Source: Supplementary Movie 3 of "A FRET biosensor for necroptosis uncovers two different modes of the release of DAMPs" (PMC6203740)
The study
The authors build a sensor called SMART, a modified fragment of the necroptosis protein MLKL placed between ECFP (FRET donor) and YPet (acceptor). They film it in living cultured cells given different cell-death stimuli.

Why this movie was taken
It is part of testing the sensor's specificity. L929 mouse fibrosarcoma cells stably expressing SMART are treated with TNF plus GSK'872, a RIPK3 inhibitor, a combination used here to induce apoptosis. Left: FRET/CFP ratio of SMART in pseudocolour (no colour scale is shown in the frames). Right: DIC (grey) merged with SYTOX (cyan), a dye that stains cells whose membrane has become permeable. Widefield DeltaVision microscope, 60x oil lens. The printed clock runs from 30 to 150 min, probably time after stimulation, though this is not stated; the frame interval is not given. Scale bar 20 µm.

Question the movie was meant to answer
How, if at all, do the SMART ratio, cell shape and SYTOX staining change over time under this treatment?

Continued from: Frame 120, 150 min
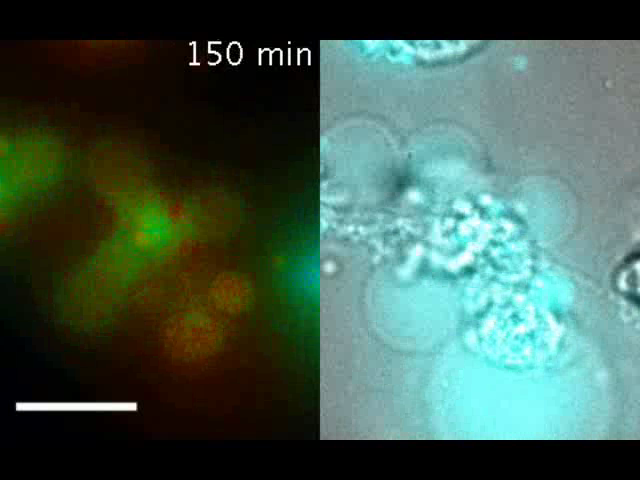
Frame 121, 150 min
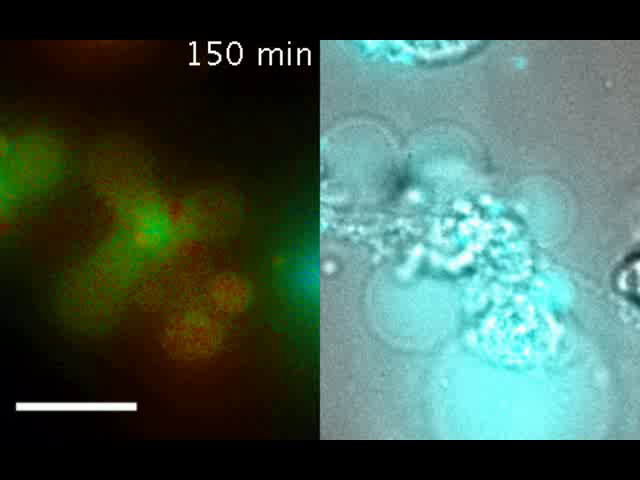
The cells do not visibly change here: the clock still reads 150 min, and the small differences in SMART texture are compression, so this is the same end state and not a new time point.

That state is secondary necrosis after apoptotic execution. The lysed cells persist as granular remnants with smooth, swollen balloons, which suggests that the failed membranes no longer exclude SYTOX yet still hold together as thin envelopes. SYTOX spreads through both remnants and balloons, probably bound to released nucleic acids, while SMART is weak and its ratio mixed. The refractile cell at the opposite edge still shows little dye and a ratio closer to that of sealed cells, so lysis remains asynchronous.

The specificity reading is unchanged: during sealed apoptotic blebbing SMART showed no rise of the kind seen in necroptosis, only a modest shift the other way that lasted tens of minutes and then eased. Its larger change came at lysis and remains unexplained. This movie has no RIPK3-active comparison of its own; the paper's TNF plus zVAD movie supplies one, with a strong ratio change before dye entry.

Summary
TNF can drive L929 cells toward RIPK3–MLKL necroptosis, even without a caspase inhibitor (PMC5085711). Inhibiting RIPK3's kinase can block this and instead trigger apoptosis (PMC13434183), though caspase activity is not reported here. From 30 to 62 min the cells stay sealed, with little shape change and steady SMART. The spread neighbour withdraws a lobe by 78 min, collapses at 86–88 min and blebs by 90–92 min. The central cell shortens at 94 min and blebs by 96 min; a third cell breaks into lobes by 106 min. Blebs then swell, retract and rejoin for tens of minutes, probably as actomyosin pressure and cortex repair compete, while the cells keep SMART. The neighbour lyses at 126–130 min, losing refractility and sensor, and SYTOX fills a round body by 132 min. A cell at the field's edge loses SMART near 128 min and is SYTOX-positive by 140–142 min. The central cell lyses at 144–150 min and the third by 148 min. Granular remnants with swollen, SYTOX-positive balloons remain, consistent with secondary necrosis after apoptosis.

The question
The movie answers partly. Shape changes first: contraction and blebbing (88–96 min), prolonged lobing (98–124 min), then swelling (126–150 min). SYTOX forms a small patch between the cells by 102–104 min, holds steady, and strongly labels remnants and balloons only at lysis (130–150 min). SMART's cytoplasmic ratio is flat to 92 min. In the central cell it then shifts modestly from 94 min, most at 104–120 min, and has mostly returned by 142 min. This shift runs opposite to the paper's TNF plus zVAD necroptosis movie, where SMART changes strongly before dye entry; since SMART rises in necroptosis (PMC6551708), it is probably a small fall, if the palettes match. The ratio jumps the other way only at lysis (146–150 min). The movie thus supports no necroptosis-like rise during apoptotic execution, but not insensitivity to membrane failure. It shows few cells, with no untreated cells, colour scale or caspase readout.

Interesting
1. The central cell's ratio jumps at 146 min while SMART is still detectable and bleb SYTOX is faint. A CCCP-killed cell in another of the paper's movies does the same before dye enters, so membrane failure itself is the likelier trigger than MLKL signalling. Altered pH or ions, background or a real sensor change could cause it; dye bleed-through may add to the later drift in sensor-poor remnants. Test a mutated or MLKL-free ECFP–YPet sensor, omit SYTOX, and permeabilise cells with detergent.

2. The sealed, blebbing central cell holds a modest, probably downward shift for tens of minutes. YFP-based sensors can respond to pH (PMC8471286) and CFP to ATP (PMC2974648), so dying cytosol may alter the fluorophores; cleavage of the sensor is another guess. The shift is seen in one cell clearly. Test with the MLKL-free sensor, a pH reporter and caspase inhibition.

3. Two cells lyse about 40 and 50 min after contracting, and their balloons persist as thin envelopes, while a SYTOX patch appears some 25 min before the first lysis. A timed pore step, perhaps GSDME, which speeds SYTOX entry in apoptotic L929 cells (PMC8720079), could precede full rupture, perhaps by NINJ1. The delay is well seen; the mechanism is a guess, and the patch may be debris. Test knockouts, with LDH release, dextran entry and a chromatin marker.

